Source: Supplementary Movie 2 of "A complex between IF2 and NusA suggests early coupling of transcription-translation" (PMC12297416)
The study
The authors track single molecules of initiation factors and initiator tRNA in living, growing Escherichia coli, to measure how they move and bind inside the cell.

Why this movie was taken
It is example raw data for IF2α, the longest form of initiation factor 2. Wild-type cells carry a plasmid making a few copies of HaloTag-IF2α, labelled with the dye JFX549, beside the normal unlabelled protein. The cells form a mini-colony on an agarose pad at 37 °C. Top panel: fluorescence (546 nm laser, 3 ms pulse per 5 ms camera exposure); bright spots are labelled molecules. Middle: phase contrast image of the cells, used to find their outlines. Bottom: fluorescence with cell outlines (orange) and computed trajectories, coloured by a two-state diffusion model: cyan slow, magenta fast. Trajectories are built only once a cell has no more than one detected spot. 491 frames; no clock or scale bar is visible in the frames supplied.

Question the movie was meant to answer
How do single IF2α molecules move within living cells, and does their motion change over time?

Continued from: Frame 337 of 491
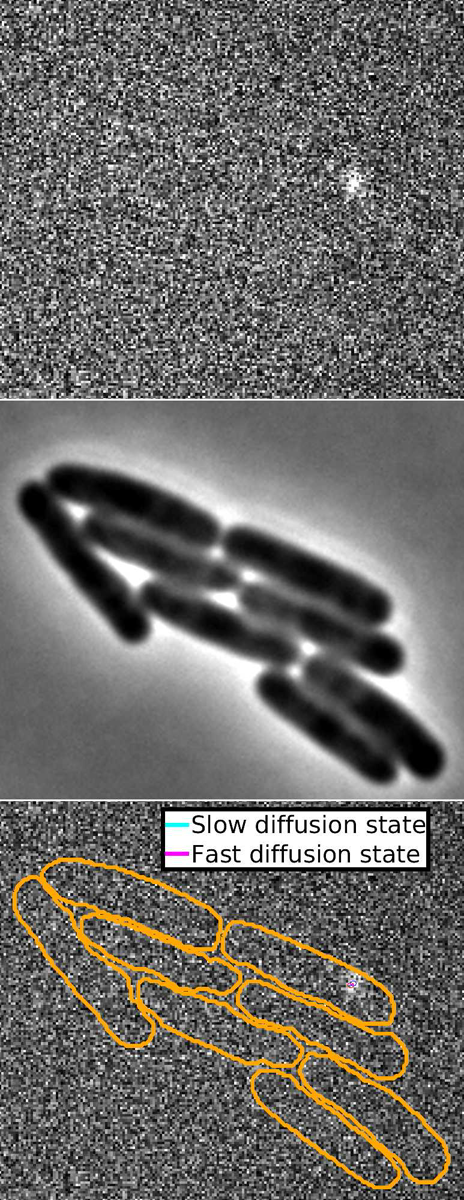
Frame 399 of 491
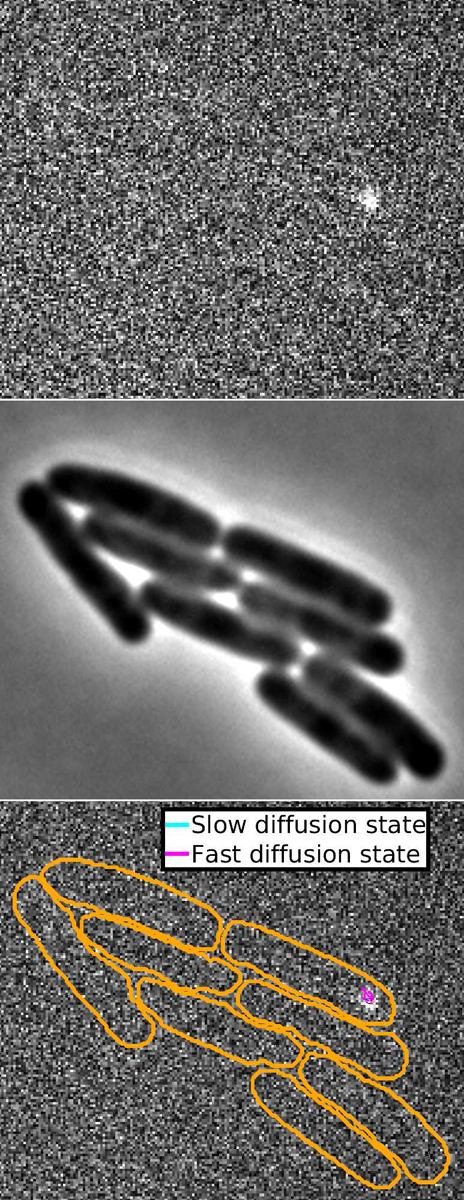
The last visible IF2α molecule continues in fast motion, supporting release from the slow hold seen before. It first moves about half a cell width inward within about 20 ms, reaches the pole side by about 95 ms and turns back by 140 ms. It covers about one cell width in all, on a folded track that is entirely fast-state. It is not detected for about 40 ms, from about 195 ms into the interval, then returns compact near the pole by 235 ms. During the gap a faint haze remains near the pole and the cell's light falls by about half without reaching background, so the dye had not bleached; defocus or a partly dark state could explain the dip.

Over the final 50 ms, IF2α shifts only about a fifth of a cell width, but its new track remains fast-state, so another stable binding event is unsupported. It stays in the same cell half throughout. The pole limits escape on one side, and in other work ribosomes are enriched outside the nucleoid [PMC4488752], so repeated brief contacts there could be slowing its spread.

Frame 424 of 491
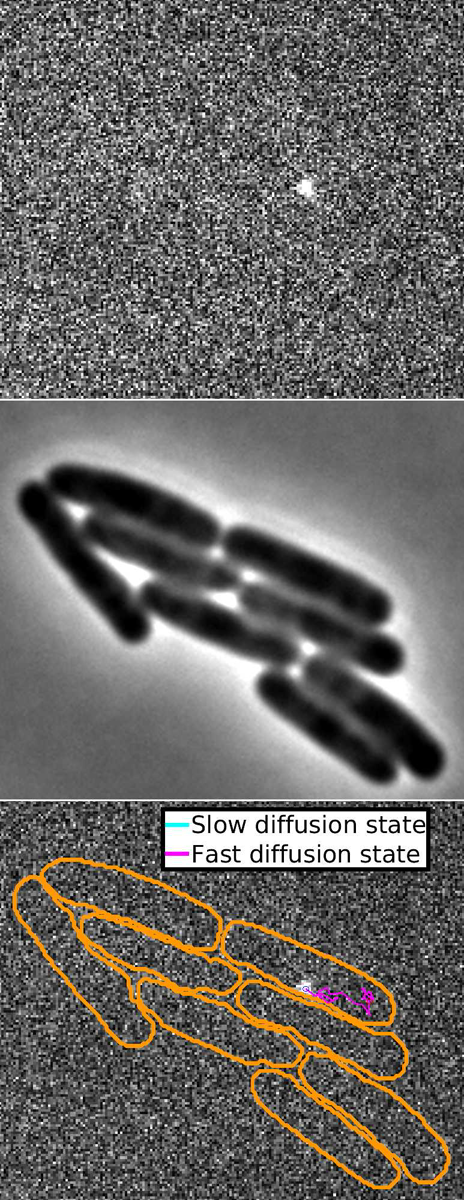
IF2α is now exploring the cell as a largely unbound factor: over about 125 ms, the last visible molecule leaves the pole and reaches mid-cell, near the border with the neighbouring cell. It covers well over one cell width in uneven steps of up to about half a cell width per 20 ms. One clear step takes it back toward the pole before it moves inward again, so this looks like a random walk rather than directed transport.

Its lengthening track is entirely fast-state, with no discernible slow segment, so no stable 30S binding is supported. It nevertheless stays compact in the sampled exposures, probably because a 3 ms pulse can limit blurring even during fast diffusion.

This departure shows that my idea of contacts holding it near the pole was, at most, temporary. The nucleoid is unlabelled, but in other work free ribosomal subunits enter it, so a mobile IF2α–30S complex remains possible.

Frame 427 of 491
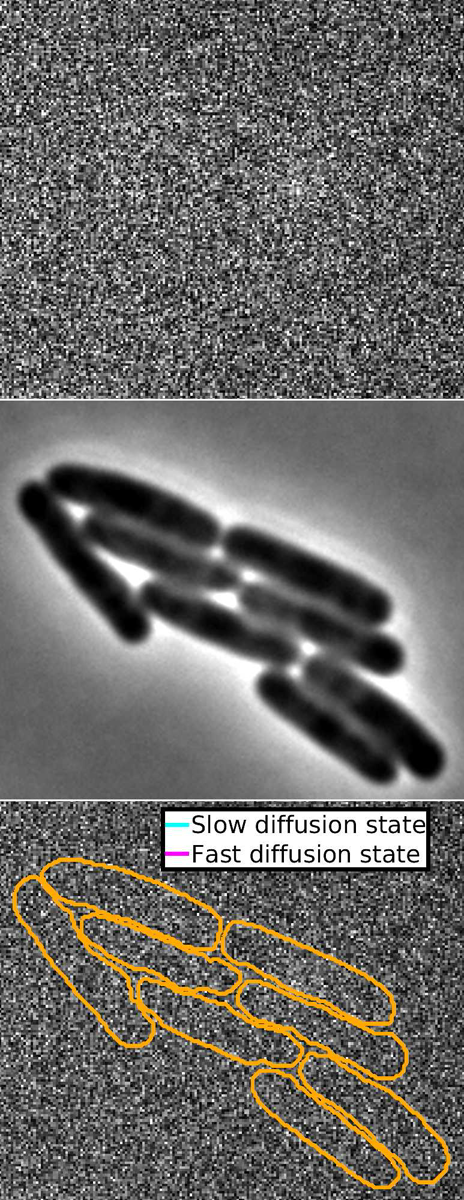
IF2α is still moving as a fast, largely unbound factor over these 15 ms and then blurs out. The last visible molecule steps by about a sixth of a cell width in each of two exposures, first along the border with the neighbouring cell and then into the cell interior, its image stretched across the cell's short axis. One exposure later only a faint, broad haze remains around that site, and the track ends.

These steps are typical of its preceding fast-state track, so there is no sign that it has just let go of a heavier partner. Stretching within a 3 ms pulse may reflect rapid movement during the exposure, and leaving focus would spread the light further. The cell's total light does not fall as the spot becomes haze, so the dye has neither bleached nor faded.

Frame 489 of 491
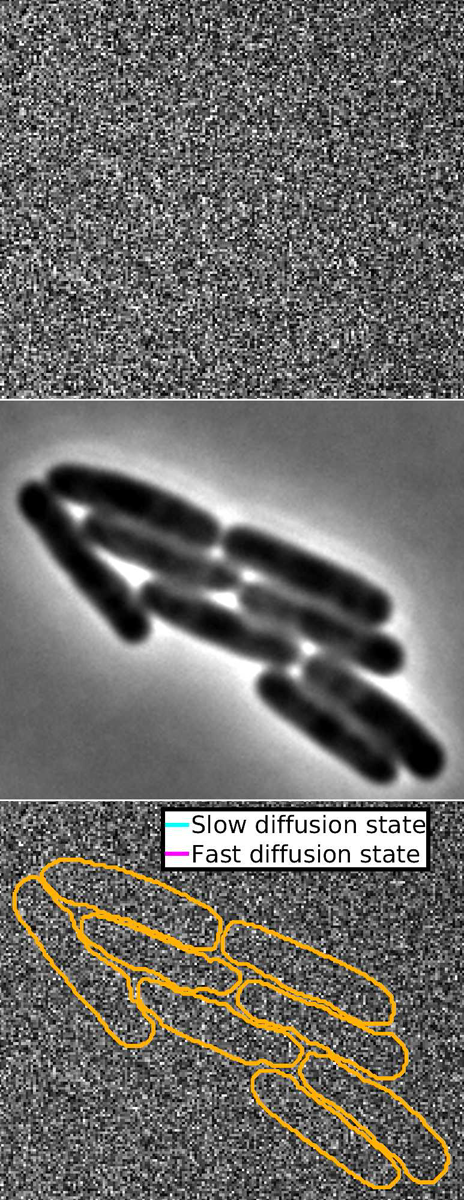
IF2α keeps diffusing in the mid-cell region of the formerly three-molecule cell, with no discernible return to stable ribosomal binding before its signal is lost. The molecule is compact again about 30 ms after the last haze, and tracked soon after. It alternates between sharp spells and haze, broad and dim at about 90–125 ms, sharp near 130–150 ms, hazy again, then sharp and tracked from about 185 to 270 ms. In these spells it shifts by up to about half a cell width. The cell's total light is the same in haze and in sharp spells, so one dye is moving or changing focus, not switching off.

The short tracks are entirely fast-state; sharp moments may include brief ribosome contacts too short to classify.

At about 300 ms the cell's light falls to background in one step and no label is discernible in any cell. Bleaching is the best explanation, because its hazy spells and earlier gap left light in the cell. Across the movie, IF2α molecules switch between slow holds and fast exploration, consistent with cycling on and off ribosomal particles, though dye loss cuts some holds short.

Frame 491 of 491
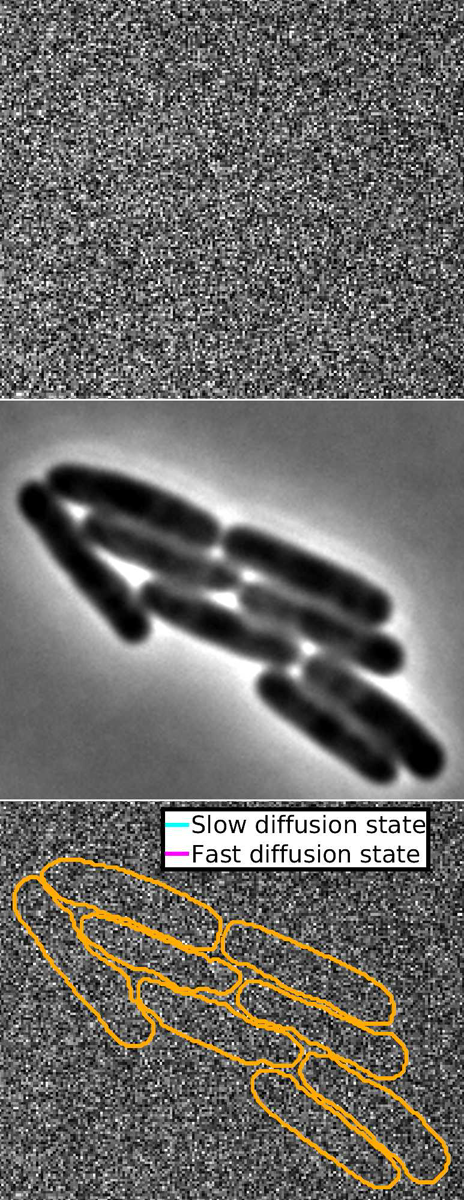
No labelled IF2α becomes visible in any of the eight cells over these last 10 ms: no spot rises above the noise and no track is drawn. The cell that held the last molecule stays at background brightness, unlike during its earlier gap, so its loss remains best explained by bleaching, although a dark state cannot be excluded in so short a time.

The darkness reports on the dye, not on translation. Unlabelled IF2, and any bleached HaloTag-IF2α, presumably continue to cycle on and off 30S subunits. The whole recording spans about 2.5 s, far too short for *E. coli* to grow visibly, so the unchanged outlines say nothing about cell health.

The movie therefore supports reversible switching between slow and fast motion, but identifying the slow state as ribosome binding rests on other knowledge. A few molecules, some lost during slow holds, cannot give reliable binding times; that needs many trajectories pooled.

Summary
IF2α helps load initiator tRNA on the 30S subunit and promotes 50S joining, then leaves. It should therefore alternate between slow travel on ribosomal particles and faster diffusion, and a few labelled copies here report such changes. Between 0 and about 0.4 s, one molecule in a middle cell holds one site until it bleaches. Another, in the outermost left cell, wanders, then holds for about 110 ms and bleaches at about 0.53 s. A molecule near the pole of the other left cell stays mostly slow until it bleaches at about 0.6 s; a label flashes twice in that cell at 0.7–0.8 s. One end-most molecule alternates holds and excursions, holds firmly at about 0.93–1.03 s, then hovers out of focus near the same place until it bleaches at about 1.36 s. The survivor, in the formerly three-molecule cell, makes repeated holds among fast runs, the longest at about 1.38–1.64 s. It then moves fast, goes from the pole to mid-cell by 2.1 s and is lost at about 2.4 s. The cells show no visible growth, as expected over 2.5 s.

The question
IF2α molecules move in at least two ways, slow holds and fast excursions, and their motion changes in both directions over tens to hundreds of milliseconds. Over 40 ms, fast-state molecules spread by about a third to half a cell width, whereas held ones move a tenth or less. Frames 50–76 and 106–154 show holds followed by excursions; frames 76–106, 176–213 and 275–337 show fast motion giving way to a hold. Frames 399–427 show sustained fast motion. The movie answers the question only partly overall. Ribosomes are unlabelled, so binding is inferred, although the paper's example movie of labelled 30S subunits shows almost only slow tracks, as this reading predicts. Several holds end in bleaching, giving only minimum durations, and few molecules are tracked. The scarcity of slow tracks late on reflects one survivor, not a trend in the cells.

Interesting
First, the light of a whole cell separates bleaching from release. When a spot blurs into haze the cell's total usually stays level, whereas most final losses are single-step drops. One end-most molecule stayed in place as haze for about 280 ms (frames 217–272), so some untracked haze may be slow, out-of-focus IF2α, and counting only tracked steps could miss bound time. Confidence is high for the bleaching steps, moderate for the slow haze. Three-dimensional tracking would test it.

Second, one molecule holds its site for at least 400 ms, whereas others hold for about 100–260 ms. It may sit on a waiting initiation complex, rebind locally, or be a nonfunctional, stuck fusion. Persistence is clear, but its cause is uncertain. Vary the dark interval between pulses to separate bleaching from release, and test whether blocking initiation changes hold times.

Third, the survivor stays in one half of its cell for most of the movie, then reaches mid-cell (frames 399–424). Ribosome-rich regions outside the nucleoid might slow it, but polar confinement or chance could suffice, so confidence is low. Map slow and fast positions across many cells with labelled nucleoids and 30S subunits.

